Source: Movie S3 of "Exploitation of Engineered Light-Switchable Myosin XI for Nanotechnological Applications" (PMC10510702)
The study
The authors test whether an engineered, light-switchable plant myosin XI motor (MyLOVChar4, fused to YFP) can be used to drive actin filaments in nanofabricated devices. This is a cell-free gliding assay: motors are held on the surface by anti-GFP antibodies, and ATP is supplied.

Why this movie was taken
It is one of several tests of device materials. The chip has a glass floor in its channels and PMMA polymer around them, and was not treated with the blocking agent pluronic F-127 (label in frame). The design is a test loop device with larger loading zones and nanochannels about 300 nm wide. Actin filaments (rabbit skeletal muscle) carry Alexa-488 phalloidin and appear bright in greyscale. They are imaged with blue light (FITC filter set), which also keeps the motors in their ON state throughout. Single panel, about 25 °C. The paper gives 4–10 frames per second for its recordings; the exact rate here is not stated and no clock is printed. Scale bar 20 µm.

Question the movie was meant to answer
Without pluronic, do actin filaments bind and move on this device, and if so, in which regions?

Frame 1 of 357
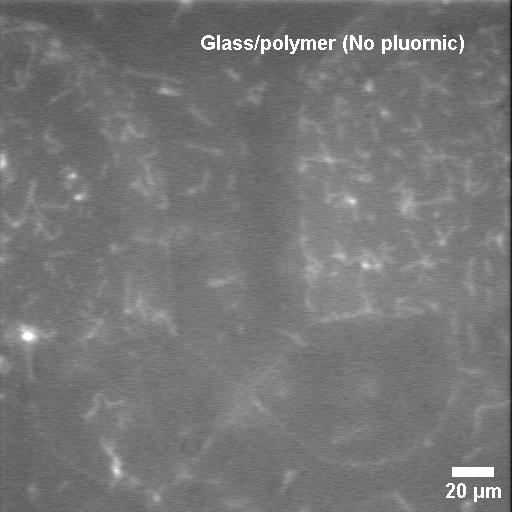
This is a stripped-down motility system of motor, track and fuel. Anti-GFP antibodies adsorbed to the chip hold MyLOVChar4 by its YFP, leaving the motor heads free to bind actin. In a working assay, each head hydrolyses ATP and steps toward the filament's barbed end; because the motor is anchored, the filament glides with its pointed end leading. A light-sensitive LOV2 domain built into the engineered motor controls its output, and the imaging light keeps it ON. Pluronic normally coats hydrophobic polymer and limits protein adsorption. Without it, antibody and motor could settle on PMMA as well as glass, so the test is where actin is captured and whether the motors there still work.

Actin is already at or near the surface, but unevenly. Filaments, many bent or crossing, crowd a straight-edged area on the right, probably a loading zone, and another on the left. The darker strip between them and the area below hold fewer, mostly short filaments, so binding is probably not confined to glass. Faint curved lines below may be actin along the loop's nanochannels. The brightest spots are probably bundles or aggregates. A single frame cannot separate gliding filaments from stuck or loosely tethered ones.

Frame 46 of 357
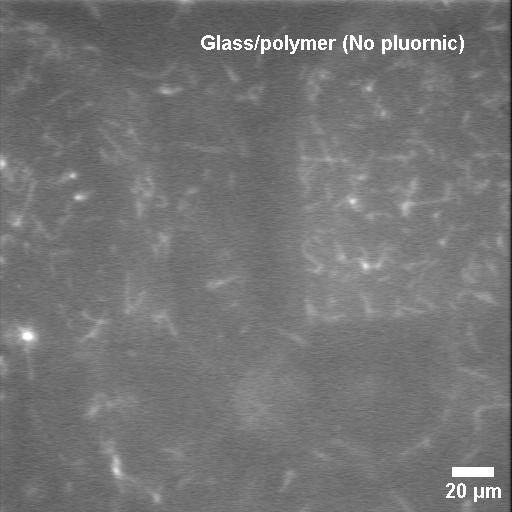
Motors are carrying actin along the loop's nanochannels. On the arc beside the right loading zone, filaments travel both ways: one just past the crossing of the two paths advances about 34 µm in 37 frames and then stalls, two ahead of it continue toward the zone, and another comes back toward the crossing, passing them on the way. On the far arc a filament starts toward the lowest point. Steps of 0.7–0.9 µm per frame, about 3–9 µm/s at the paper's rates, are sustained and directed, which diffusion would not give. Opposite directions in one channel fit motors anchored in all orientations: each filament's polarity decides which way it goes.

Filaments also glide in both loading zones; one in the right zone follows its lower border toward the inner corner for about 35 µm. The bright aggregates stay put.

In the darker strip between the zones, several short filaments keep nearly the same position and orientation. They are probably held on PMMA by inactive or badly oriented motors, or by direct adsorption, so binding there does not by itself mean motility.

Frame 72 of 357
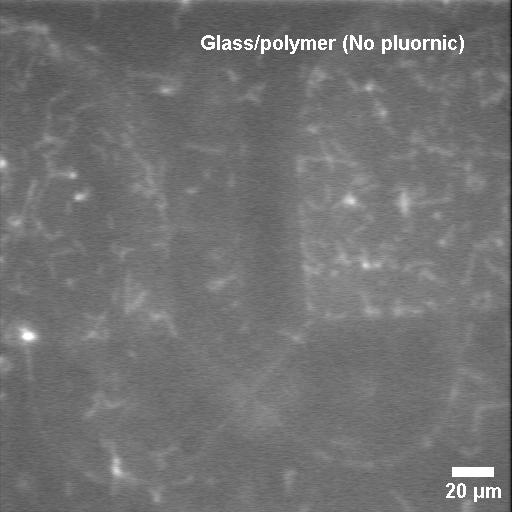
Motors now feed new actin into the network. From about frame 50 a filament leaves the right loading zone at its lower inner corner, enters the nanochannel and is roughly 12 µm inside by frame 72. The channel shows as a faint steady line, so the moving segment, not the line, reports transport.

On the right arc, the stalled filament holds for over 20 frames, then its front part moves off at about frame 65 while the rest stays. It has probably broken at a pinned point, since motor forces can fragment actin (PMC7948409), although two overlapping filaments separating would look alike. Farther along, one filament slows beside a fixed bright spot and the one behind catches up. The oncoming filament keeps moving toward the crossing.

In the left zone, a filament glides about 20 µm along the curved inner border, as if the wall steers it. The right zone keeps exchanging filaments, while the one beside its right central aggregate holds its place.

An initially blurred filament near the far arc comes into focus and settles on the surface between the channels. Short filaments in the darker strip remain nearly fixed.

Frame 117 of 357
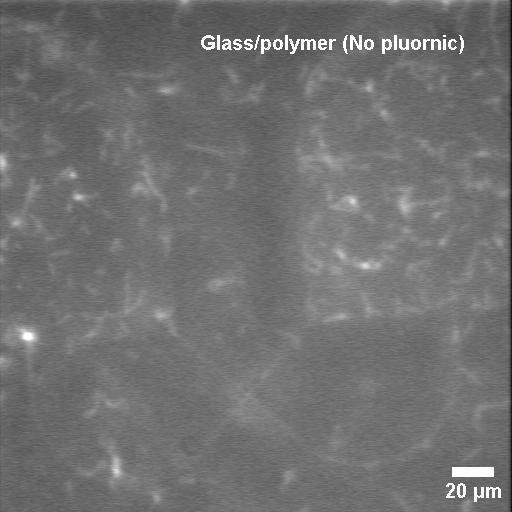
Transport now fills the crossing paths. Two filaments travel one behind the other from the right loading zone's corner, and the first passes straight over the crossing at about frame 108. On the right arc the piece left behind starts moving again near frame 90 and follows its partner toward the zone. The filament coming the other way halts for about 15 frames, then resumes at 0.77 µm per frame, near its earlier speed. Such a stop and start fits a brief hold by one non-cycling head that the working motors overcome. The crossing lines are otherwise steady in brightness, so they mark the channels; the segments moving along them are the actin in transit.

Motors also work outside the channels. The filament that settled inside the far arc glides about 35 µm across the surface there, which is probably PMMA.

In the right loading zone filaments keep gliding past the fixed aggregates, and in the left zone two filaments follow the curved border. Between the zones, several short filaments still barely move, so neighbouring parts of the polymer seem to hold actin differently.

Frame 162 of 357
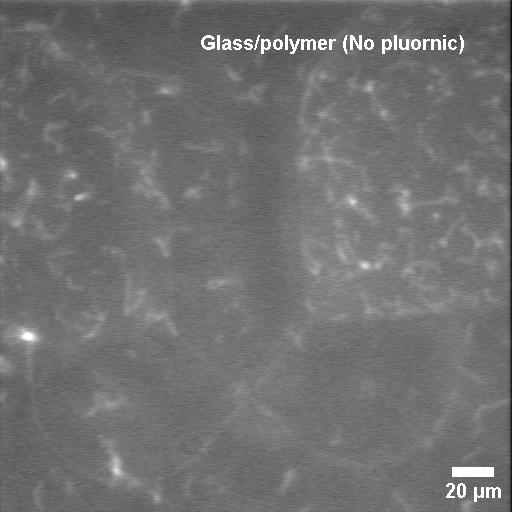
Motors complete a delivery: the two leading filaments on the right arc reach the right loading zone at about frame 135. The two pieces behind them follow, the oncoming filament approaches the crossing, and the pair from the right zone's corner passes beyond it onto the far arc. The filament gliding on the surface between channels crosses the line of the far arc and carries on outside it.

Zone borders guide actin too. Two filaments glide about 30 and 40 µm along the left zone's curved border, while others move up along the right zone's straight inner border, away from the corner. This fits stiff actin being turned along a wall that the motors push it against.

In the right zone, a strand extends from the left central aggregate after about frame 140 and separates from it by frame 155, then another points toward the lower right, so filaments probably glide past or off the aggregate. The right central aggregate's filament stays in place, dimming near frame 138 as the zone loses sharpness, probably through focus.

Between the zones, short filaments still keep their places without evident gliding.

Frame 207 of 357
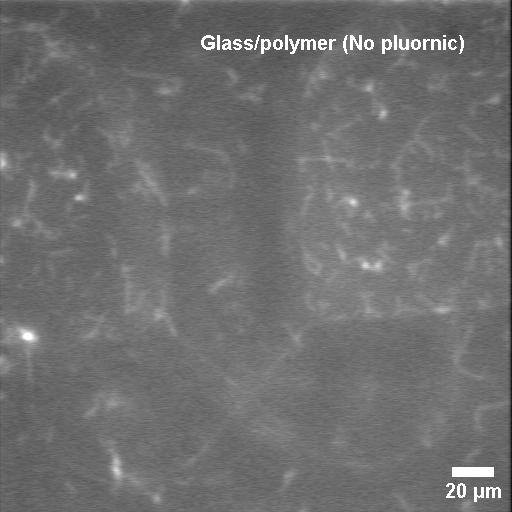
Filaments keep to their own path where the channels cross. The one that came back along the right arc passes the crossing at about frame 187 and heads straight for the left loading zone's corner; the pair from the right zone runs to near the far arc's lowest point. On the right arc the two trailing pieces slow at the same fixed bright spot where an earlier filament slowed, close up and move on toward the zone, so that spot is probably a local obstacle or extra binding site. The arc behind them fades because its actin has moved on.

In the left zone, motors push a filament down the straight inner border to the corner, its lower end leading, and a second follows along the wall. Outside the channels a short filament glides inside the far arc, showing again that motors work on that surface.

In the right zone, two crossing filaments form a long fork above the right central aggregate, whose own filament stays in place. Between the zones, one short filament tilts about a nearly fixed position and another bends into a longer curve; both fit attachment at a few points, and neither travels away.

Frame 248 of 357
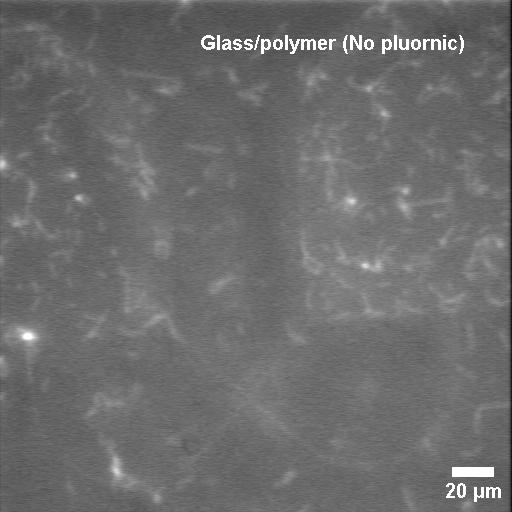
Motors deliver actin to both ends of the loop. The two pieces on the right arc reach the right loading zone near frame 240, and the filament crossing from that arc closes on the left zone's corner, covering about 30 µm at 0.7 µm per frame. The pair on the far arc is lost from view among bound aggregates near its lowest point.

The right zone's wall-bound line is a long gliding filament: its front advances down the inner border and its tail follows. The fork above the right central aggregate resolves into filaments that leave separately: the strand reaching to the aggregate and the upper arm go first, then another slides over a bend toward the outer side, its tail following its front. The aggregate's own filament stays in place.

In the left zone, the filament that reached the corner turns back into the zone along the lower border, so a channel mouth does not capture everything that arrives. A bent filament beside that mouth stays bound.

Inside the far arc, the short filament on the surface between channels glides on for over 20 µm toward the left zone. Between the zones, the previously bent filament is short and straight again and its neighbours stay put, supporting tethering without gliding there.

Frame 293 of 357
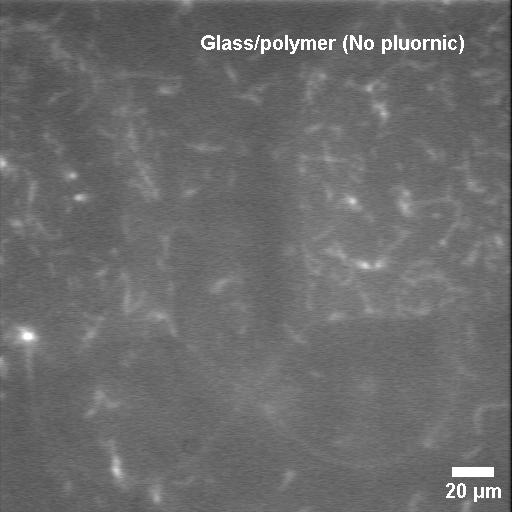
One filament completes the crossing between zones: near frame 254 the actin that came back along the right arc leaves the channel at the left loading zone's corner, having covered about 168 µm since frame 8. About 18 frames later another filament enters the same mouth in the opposite direction and is about 10 µm inside by frame 293, at roughly 0.5 µm per frame. The channel therefore carries actin both ways, with no sign that the motors have stalled. The bent filament beside the mouth remains bound while others pass.

On the surface between channels, probably PMMA, two short filaments glide to the left zone's lower side, one arriving from near the far arc and one from within the loop.

In the right zone, the long filament on the inner border bends away from the wall, front first, and glides back into the zone, so the wall guides it only temporarily. Filaments near the outer side keep being exchanged, while the right central aggregate's filament stays nearly straight, with another probably overlapping its far end late on.

Filaments between the zones keep their places.

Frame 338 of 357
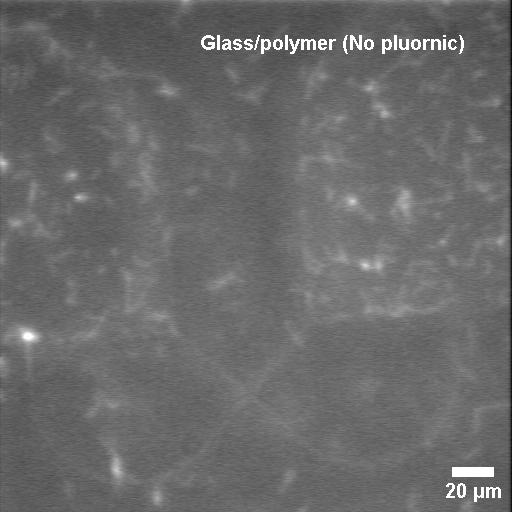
Motors keep the newest channel filament moving: it advances about 25 µm from the left loading zone toward the crossing. In that zone filaments glide along smooth curves, one for nearly 30 µm.

At the right zone, guidance and escape both occur. A strand reaching down from the lower aggregate pair pulls clear of it by about frame 323 and joins the actin on the lower border, adding to a nearly continuous line there by the end. It fits gliding to a wall that turns the filament along it, though fixed pieces make up part of the line. At the inner border, a filament glides outward over the edge, front first, and blurs beyond it at about frame 322. It probably ran out of motors to hold it and lifted into solution, so the step does not confine every filament.

The right central aggregate's filament is straight again, supporting overlap as the cause of its apparent curve, and weakens only when fine detail across the zone softens after about frame 325. A slight focus shift explains that better than detachment.

Most filaments between the zones keep their places without evident gliding.

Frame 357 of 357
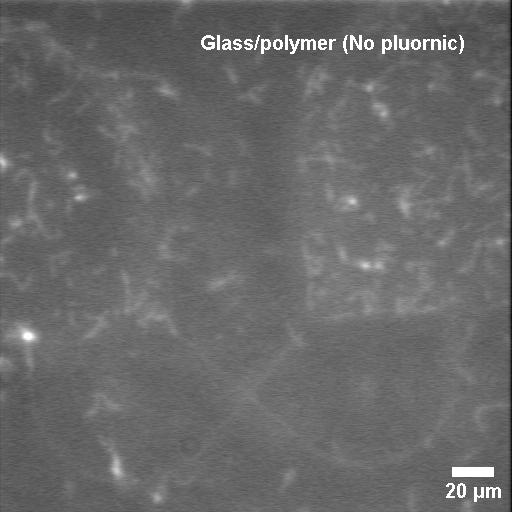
Motors are still working as the recording ends. The filament that entered from the left loading zone moves another 10 µm or so and reaches the crossing of the paths in the last frames, at about the speed it has kept since entering. In both zones filaments go on gliding or changing place: the V-shaped pattern toward the right zone's outer side changes shape within 3 frames and loses its form by about frame 351, and the lower-border line there breaks into separate patches.

Tethered actin remains alongside. The right central aggregate's filament is still in place, fainter than before, and another strand becomes visible beside it in the last samples. Between the zones, short filaments stay put.

Overall, without pluronic, actin binds both in the device's channels and zones and on the surface around them. It glides in both loading zones and along the nanochannels, in both directions. Outside them most filaments are simply held, but a few short ones glide inside the loop, so motors have probably settled in working form on part of the PMMA as well.

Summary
Surface-held MyLOVChar4 motors, kept ON by the imaging light, drive actin across this chip. The 357 frames span roughly 36–89 s at the paper's rates. Actin is already bound at frame 1, densely in the loading zones and sparsely outside them. Filaments glide in both zones at a median of about 0.6 µm per frame and along the nanochannels at about 0.5–1.1 µm per frame while moving, or roughly 2–11 µm/s. In the channels they travel both ways and pass each other. One goes from the right arc through the crossing to the left zone, about 168 µm between frames 8 and 254; two enter from the right zone's corner after frame 50 and run onto the far arc; another enters from the left zone near frame 272 and reaches the crossing by the end. Zone walls steer filaments, some of which later turn away or run over the edge. Between the zones, most filaments keep their places throughout, though a few tilt or bend. Inside the loop, a few short filaments glide across the surface between channels.

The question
Yes: without pluronic, actin binds and moves. It moves in both loading zones and in the nanochannels: follow the right arc through frames 1–46, the right zone's corner from 50 to 117, and the left corner from 248 to 293. Outside them binding is common, probably on PMMA, though I infer the material from device geometry. Most of that actin is static from frame 1 to 357, but a few filaments glide there, notably inside the far arc in frames 72–160 and 170–265. So binding is not confined to the channels, and motility is strongly but not completely so. In Movie S1, at 10 frames per second, filament steps on an open surface roughly double from OFF to ON, to about 0.75 µm per frame; the steps here resemble ON, but the frame rate is not known. Without a pluronic-treated comparison, this movie cannot show what pluronic changes.

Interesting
First, filaments pause and restart in the channels. One on the right arc stalls for over 20 frames, then its front leaves before its rear, and the two pieces together are about as bright as the original. Breakage at a pinned point fits; two overlapping filaments are possible. Confidence is moderate. Sparse two-colour filaments would distinguish them, and removing dead motors should reduce the stalls.

Second, polymer outside the channels holds most filaments still yet lets a few glide. Patchy motor density or orientation fits, as does direct adsorption of the static ones. Confidence is moderate. Motor-free PMMA, with and without antibody, would separate adsorption from motor binding; raising ATP would test for rigor heads.

Third, traced filaments go straight over the crossing, and walls steer filaments only for a while. Actin stiffness probably carries them straight on. Confidence is moderate for the straight passage, low for the cause, because few filaments cross. Counting many crossings, with filaments of known length, would test it.

